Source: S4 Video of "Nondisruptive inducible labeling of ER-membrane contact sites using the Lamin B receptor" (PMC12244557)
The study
The authors use a chemical trigger, rapamycin, to link a tagged endoplasmic reticulum (ER) protein, Lamin B receptor (LBR), to anchor proteins on other membranes in human cells, and examine where LBR goes and what happens to ER-membrane contact sites.

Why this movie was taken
It follows LBR alongside an established marker of ER-plasma membrane contact sites in one live mitotic HCT116 cell. Panels, left to right: LBR-FKBP-GFP (green in merge); mScarlet-I3-6DG5-MAPPER, the contact site marker, with its FRB sequence replaced (caption says magenta; looks red in the merge); Stargazin-EBFP2-FRB, the plasma membrane anchor; merge, with DNA stained by SiR-DNA (blue). Rapamycin (200 nM), which joins FKBP to FRB, is added between the first and second frames. Boxed regions are enlarged 3× in insets. Ten frames; clock in mm:ss, 00:00 to 05:00. Scale bar 10 µm.

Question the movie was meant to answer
How are LBR and MAPPER distributed before and after rapamycin, does either change, and how do their positions compare?

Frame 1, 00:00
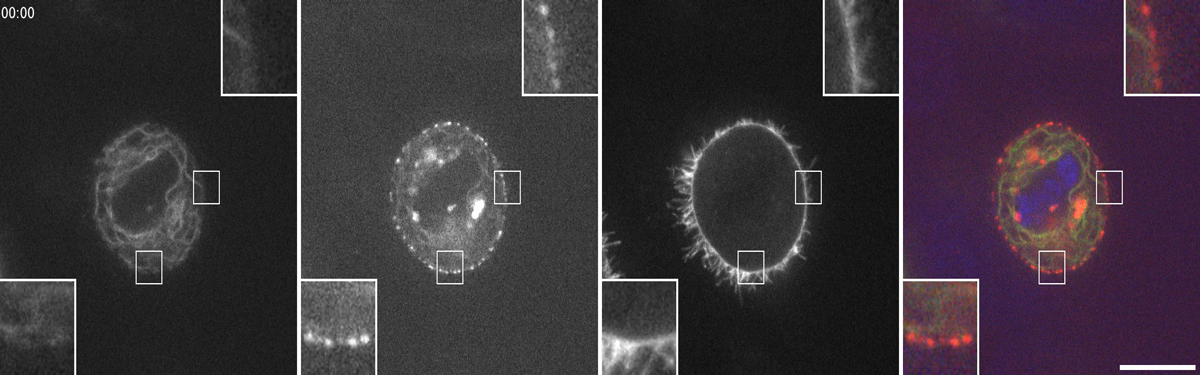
This human cell is in mitosis. With no interphase nuclear envelope to hold it, LBR, normally an inner nuclear membrane protein, lies in the ER: LBR-FKBP-GFP marks long, curving ER membranes wrapped around a cleared central region that holds the SiR-DNA-stained chromosomes. The spindle probably occupies the rest of that region, as the mitotic spindle is known to sit in a largely membrane-free exclusion zone (PMC9066052).

The ER also touches the plasma membrane at small contact sites, which in other work support lipid transfer and calcium handling. MAPPER reports them because it is anchored in the ER and binds plasma membrane lipids through a basic tail, so it collects where the gap is narrow. Here it forms separate puncta around most of the cortex, dimmer on the flank with the densest protrusions, showing that contacts exist before any rapamycin. MAPPER can itself act as a tether (PMC8995094), so it may have enlarged some. Its larger internal bodies are not at the surface; LBR signal is also raised there, about 1.4-fold over nearby ER, so they may be dense ER, aggregates or endolysosomal material.

Stargazin-FRB outlines the plasma membrane and its fine protrusions, probably filopodia and retraction fibres. LBR is at most slightly brighter at MAPPER puncta than between them, about what some ER at the contacts or slight signal bleed-through would give. Rapamycin will let LBR bind Stargazin wherever the ER comes close enough; MAPPER, lacking FRB, should not be captured directly. The test is whether LBR gathers at existing contacts or creates new ones.

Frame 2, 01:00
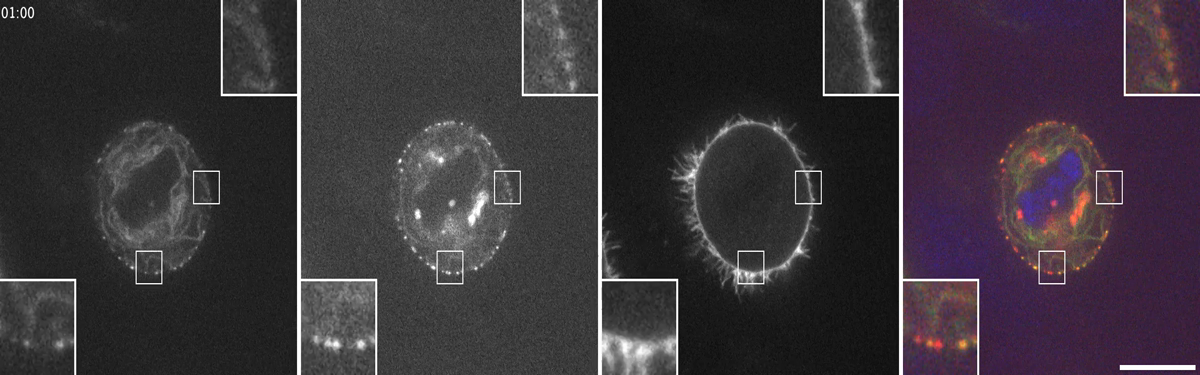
Rapamycin has begun trapping LBR at the cell surface, and it does so at discrete spots rather than along the whole membrane. By one minute LBR-FKBP-GFP forms small puncta around the cortex that were absent before. In the lower inset these coincide with MAPPER puncta, but unequally: one contact is already rich in LBR while its neighbours remain mostly MAPPER. The side inset shows a fainter, beaded LBR line alongside MAPPER.

Stargazin-FRB still lines the membrane continuously, so anchor supply does not explain the spots. The likelier limit is where the ER comes close enough for FKBP and FRB to be bridged. LBR probably diffuses through the continuous ER and is held on reaching such a site, which would fit the rapid, uneven filling.

Most LBR remains in the internal ER around the chromosomes. MAPPER keeps a similar punctate pattern, with no obvious expansion of contacts, favouring capture at existing sites so far.

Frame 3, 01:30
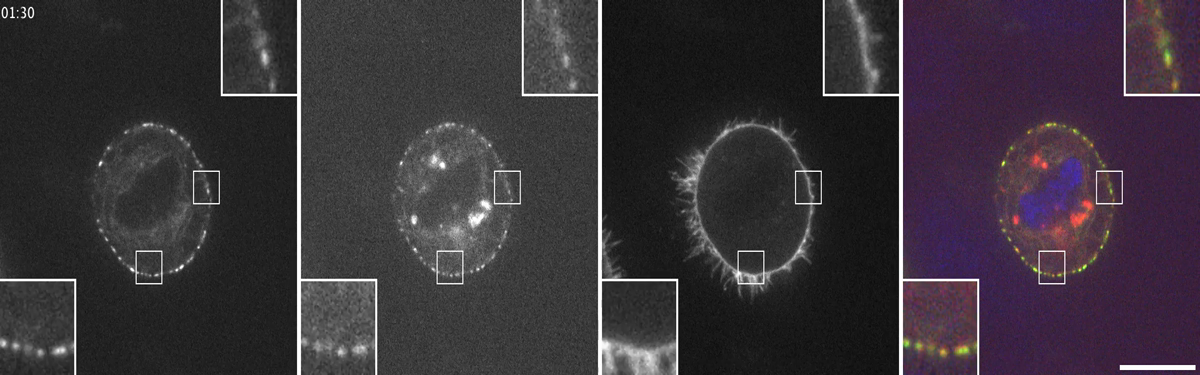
LBR is draining from the internal ER into the contact sites, and most of this shift happens within these 30 seconds. LBR-FKBP-GFP puncta become brighter and more numerous around nearly the whole cortex, while the ER strands around the chromosomes fade and lose definition. Opposite changes in one continuous membrane system suggest that LBR diffuses through the ER and is held by rapamycin on reaching Stargazin-FRB, though a small focus change could contribute to the blurring.

The contacts that lagged are catching up: in the lower inset LBR now occupies a row of spots largely matching MAPPER, and the faint beaded line in the side inset has become distinct puncta, also alongside MAPPER. MAPPER itself is no brighter there, perhaps slightly dimmer, and gaps persist despite continuous Stargazin. LBR is therefore probably loading existing contacts rather than zipping more ER onto the membrane. MAPPER's internal bodies gain no obvious LBR, as expected for structures away from the anchor.

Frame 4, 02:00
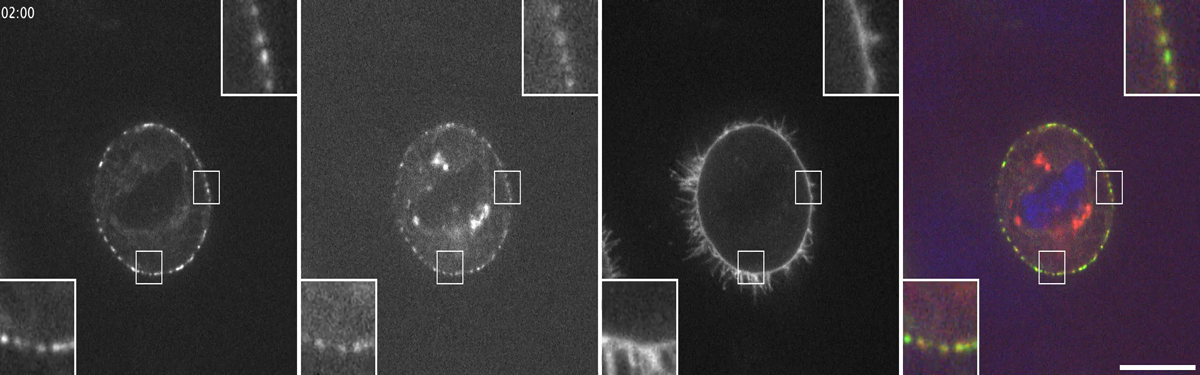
LBR capture continues but is slowing, as if the contact sites are nearing capacity or the free ER pool is running low. LBR-FKBP-GFP puncta still ring the cortex and stand out a little more in the side inset, while the ER around the chromosomes dims only slightly further, a much smaller shift than in the previous 30 seconds.

LBR stays in separate spots even though Stargazin-FRB is continuous between them, so the ER has not visibly zippered along the membrane. In the side inset MAPPER now also resolves into a row of faint beads broadly following LBR, whereas the lower row is slightly dimmer. These small, opposite differences fit contacts shifting or focus and noise better than a general gain or loss of contacts.

MAPPER's large internal bodies change shape beside the chromosomes but still gain no obvious LBR, so they probably move independently of the capture.

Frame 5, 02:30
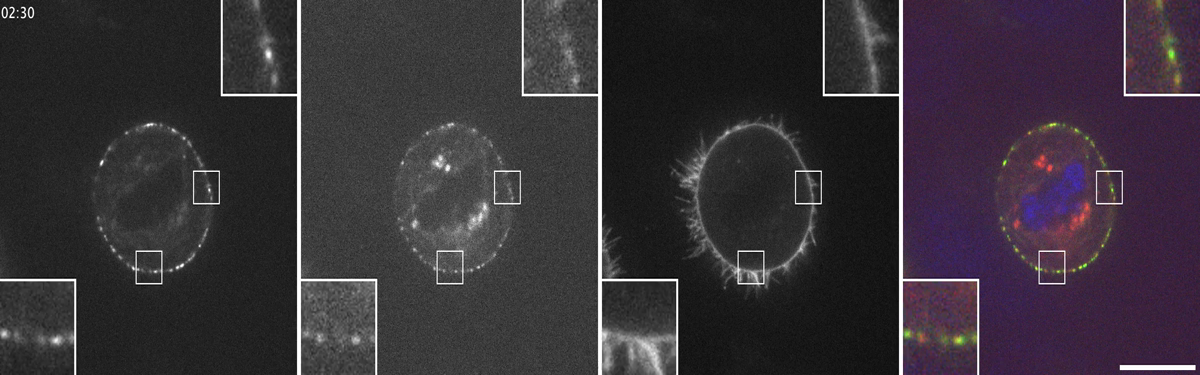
LBR capture has nearly levelled off. LBR-FKBP-GFP still rings the cortex as separate puncta with no clear overall gain, and the ER around the chromosomes is only faintly visible, little changed from 30 seconds ago. This fits a largely depleted pool of free LBR, or contacts close to full, and the movie cannot yet separate the two.

The contacts are not all loaded alike. In the lower inset LBR and MAPPER share a bright spot, but a neighbouring spot is mainly MAPPER with only weak LBR. The LBR spots in both insets keep nearly the same places as at 02:00, so these contacts look stable over 30 seconds; one MAPPER spot in the lower row dims, which noise or a slight focus change could explain. MAPPER is faint in the side inset, where LBR remains distinct, with no sign that contacts are spreading.

Stargazin-FRB stays continuous along the membrane while its protrusions bend and regroup. LBR does not follow it into them, probably because they lack ER.

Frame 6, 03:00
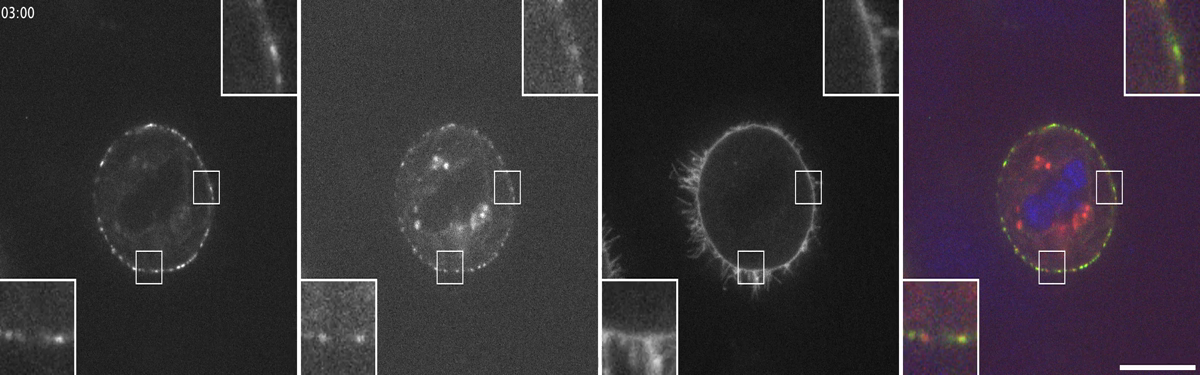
LBR has settled close to a steady distribution at the cell surface. LBR-FKBP-GFP still rings the cortex as separate puncta, and the ER around the chromosomes stays faint, with no clear further transfer between them. Rapamycin-linked LBR is probably held at the contacts while little free LBR remains to arrive, although full contacts would look similar.

The uneven loading noted at 02:30 persists. In the lower inset one bright spot carries both LBR and MAPPER, while a neighbour remains mainly MAPPER, so this looks like a real difference between contacts rather than a momentary fluctuation. That site may have a less favourable gap for FKBP-FRB bridging, or may have filled too late to receive much LBR.

In the side inset LBR forms a more elongated streak beside weak MAPPER, a change too small to show contact growth. Around the cortex, gaps remain despite continuous Stargazin-FRB, so there is still no sign of ER zippering along the membrane.

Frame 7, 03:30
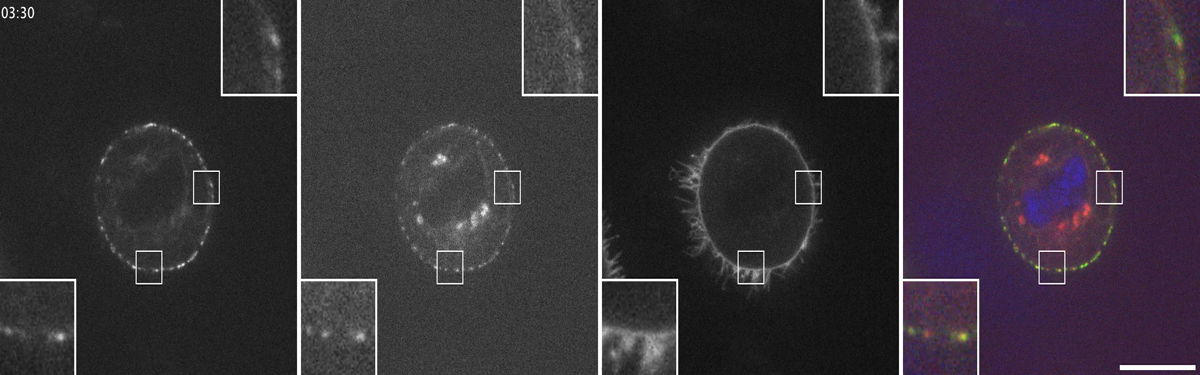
LBR and the contact sites have barely changed, so the system appears close to steady. LBR-FKBP-GFP remains in separate cortical puncta, with no clear further loss from the faint ER around the chromosomes.

The individual contacts at the lower cortex are still holding their places: the same three MAPPER spots persist with nearly the same spacing, so these sites last at least tens of seconds. The right-hand one is still rich in both LBR and MAPPER, the left-hand one carries some of both, and the middle one remains mainly MAPPER. A contact that stays poor in LBR while its neighbours are loaded argues against simple late arrival with free LBR still plentiful; its gap or local ER supply may be unfavourable, though MAPPER there could also mark a different structure. At the side, LBR has become a softer spot beside weak MAPPER, within the range of small movements or focus.

MAPPER's internal bodies cluster and regroup near the chromosomes without gaining obvious LBR, although the weak LBR signal that overlaps them persists.

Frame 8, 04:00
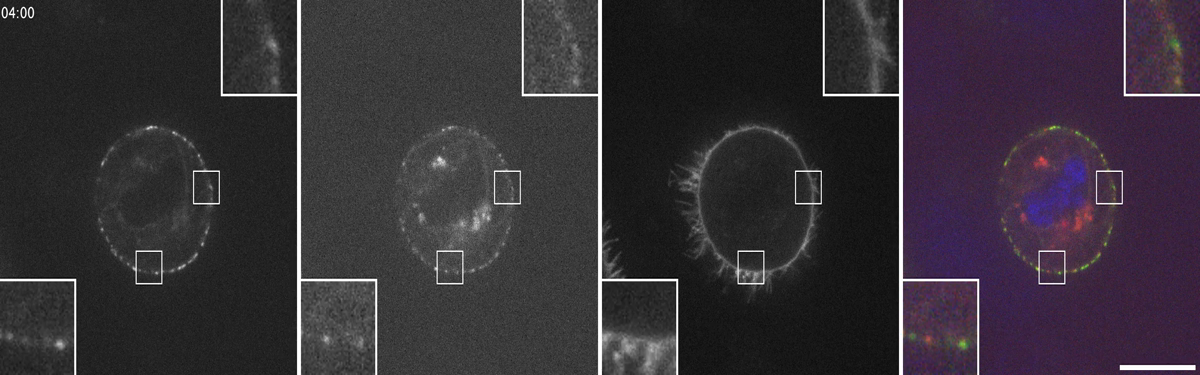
LBR remains held at the contact sites and the overall distribution is still close to steady. LBR-FKBP-GFP forms separate puncta around the cortex, and only faint curved ER membranes are visible near the chromosomes. They are slightly easier to make out than at 03:30, probably because a different plane is in focus, so this is not evidence that LBR is being released.

In the lower inset, the right-hand contact keeps its LBR while its MAPPER dims by about half, and the left-hand MAPPER spot fades too; the middle one remains mainly MAPPER. LBR held by rapamycin could outlast MAPPER, whose lipid binding is known to be reversible, but focus or noise could explain one such step. The three contacts themselves stay where they were at 03:30, so it is MAPPER's brightness at them that varies, not their position. Across the whole cell, MAPPER in the internal ER and at the cortex has been fading in step, as bleaching would produce. At the side, LBR still lies beside weak MAPPER spots.

Stargazin-FRB protrusions bend and regroup, yet LBR neither enters them nor fills the gaps along the membrane.

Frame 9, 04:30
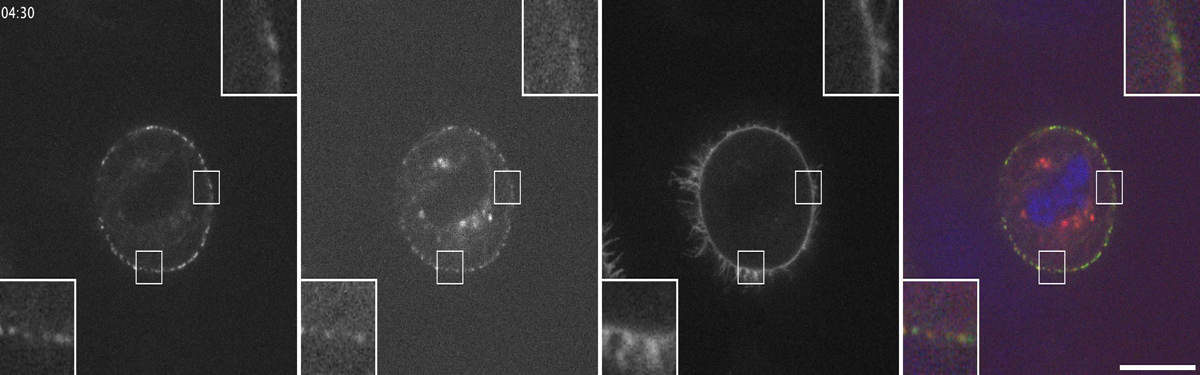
LBR stays captured at contact sites that hold their places, while the brightness of individual contacts fluctuates. LBR-FKBP-GFP still rings the cortex as separate puncta. The ER strands that seemed clearer around the chromosomes at 04:00 are fainter again, which supports a focus change then rather than release of LBR.

In the lower inset, the right-hand contact loses nearly half its peak LBR and broadens, so LBR now forms a row of more equal spots. The left, middle and right spots lie where they did at 04:00, and the middle one carries the same weak LBR as before under fading MAPPER, so it has not been newly loaded. A drop confined to one contact exceeds the slow dimming of the whole cell; that contact may be spreading or splitting, or slipping slightly out of focus. At the side, LBR remains distinct while MAPPER is barely above background.

Gaps persist along the continuous Stargazin-FRB membrane, so three and a half minutes after LBR first appeared at the cortex there is still no visible spreading of contacts. The clearest gap is along the protrusion-rich flank, where MAPPER is sparse too, so abundant anchor without contacts captures little LBR.

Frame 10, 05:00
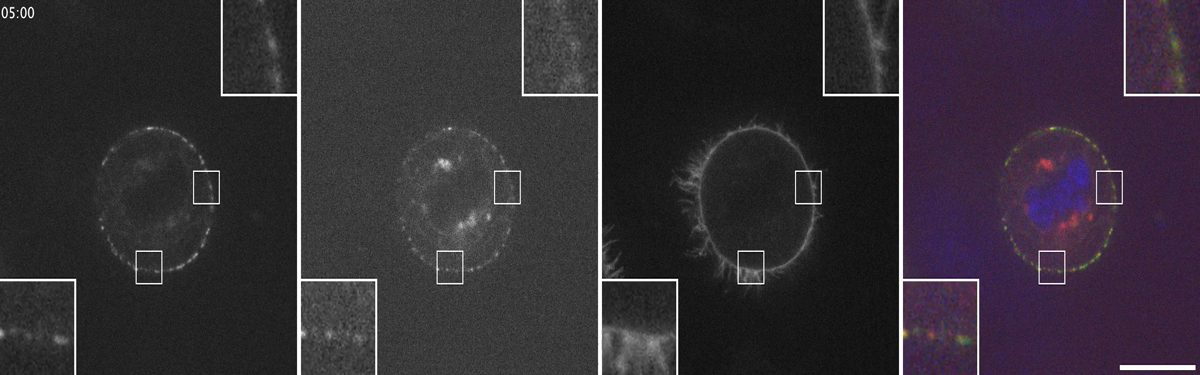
LBR ends the movie held at the contact sites, with no further net transfer. LBR-FKBP-GFP still rings the cortex as separate puncta and the ER around the chromosomes stays faint. Both have dimmed slowly since about 02:30, as bleaching would produce, rather than one draining into the other.

In the lower inset, the right-hand contact is still rich in LBR but has not regained its 04:00 brightness, another contact carrying both LBR and MAPPER lies at the left edge, and the middle spot is still mainly MAPPER with weak LBR. That middle spot has been traceable since 02:30, so its poor loading lasts minutes, though its cause remains unresolved. At the side, MAPPER is almost lost in background beside softer LBR, so overlap is hard to judge there.

Across the five minutes, MAPPER stays punctate without clear expansion, while LBR moves from the internal ER to largely matching, not identical, sites. MAPPER fades to under 40% of its starting signal over the whole cell, but its split between interior and cortex hardly changes, so the ER itself has not visibly been pulled to the membrane. This favours rapamycin trapping diffusing LBR mainly at pre-existing contacts, although a few small new contacts cannot be excluded. The chromosomes remain unseparated, so mitotic exit does not explain LBR's relocation.

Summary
In this mitotic cell, LBR behaves as a mobile ER protein that rapamycin traps where the ER lies close enough to the plasma membrane for FKBP and FRB to be bridged. At 00:00, LBR-FKBP-GFP marks ER membranes around the chromosomes, with little or no enrichment at the cortical MAPPER puncta, so contacts exist before capture. By 01:00 LBR appears at discrete cortical spots, and by 01:30 these ring most of the cell as the internal ER dims. MAPPER's split between interior and cortex hardly changes meanwhile, so LBR appears to diffuse through the ER and be held at contacts, without the ER itself being hauled outward. Transfer slows at 02:00 and is nearly level from 02:30, probably because free LBR is depleted or contacts are full. From 03:00 to 05:00 LBR stays in separate puncta, mostly fixed in place, although Stargazin-FRB lines the membrane continuously, so the ER shows no visible zippering. All three proteins also fade over the movie, most simply by bleaching. The chromosomes remain unseparated throughout, so mitotic exit does not explain the relocation.

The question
Before rapamycin, LBR lies throughout the ER while MAPPER already marks cortical contacts (00:00). Afterwards LBR moves strongly to the cortex (01:00–01:30) and remains there: its cortex-to-interior ratio rises from about 0.55 to 1.45 by 02:30, while MAPPER's stays near 0.7. MAPPER stays punctate with no clear expansion, and its fading is shared by the whole cell. Their positions largely match (at 02:00, 20 of 23 LBR peaks lie within about 0.2 µm of a MAPPER peak, against roughly a quarter by chance), and LBR at 01:30 also follows the MAPPER pattern seen before rapamycin. Some spots remain mainly MAPPER (02:30–05:00). The movie answers the distribution question clearly. It only partly shows that LBR marks pre-existing contacts without altering them: this is one cell and one plane, 30 seconds or more separate the frames, and light microscopy cannot measure membrane gaps. MAPPER can itself tether ER and lengthen cortical ER in other cells (PMC8995094), but LBR also collects in discrete cortical spots in the paper's S1 cell, for which no MAPPER is listed.

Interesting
1. Neighbouring contacts load unequally: one MAPPER spot at the lower cortex stays poor in LBR from 02:30 to 05:00, and a few of about 25 puncta around the cell are similar. Contacts may differ in gap width or ER supply. I am fairly sure of the mismatch, but not of its cause. Correlative electron microscopy of these spots, or FKBP-FRB linkers of different lengths, could test it.

2. The flank with the densest Stargazin-rich protrusions captures little LBR and has little MAPPER (01:30–05:00), so contacts rather than anchor supply probably limit capture. Contacts may be excluded there by the cortex beneath the protrusions, or the ER may simply not reach it in this plane. Confidence is moderate for one cell. An ER luminal marker with three-dimensional imaging would show whether ER reaches that membrane.

3. LBR is captured without visible hauling of the ER, whereas the same Stargazin trap acting on Sec61β in HCT116 cells moved the ER itself to the membrane, with maximum clearance at a median of 15 minutes (PMC9066052). The difference could lie in the protein, its amount, or the shorter time here. Confidence that bulk ER stays put is moderate, because MAPPER is the only other ER protein followed. Imaging LBR and an untagged-for-capture ER marker together for 30 minutes would separate these.

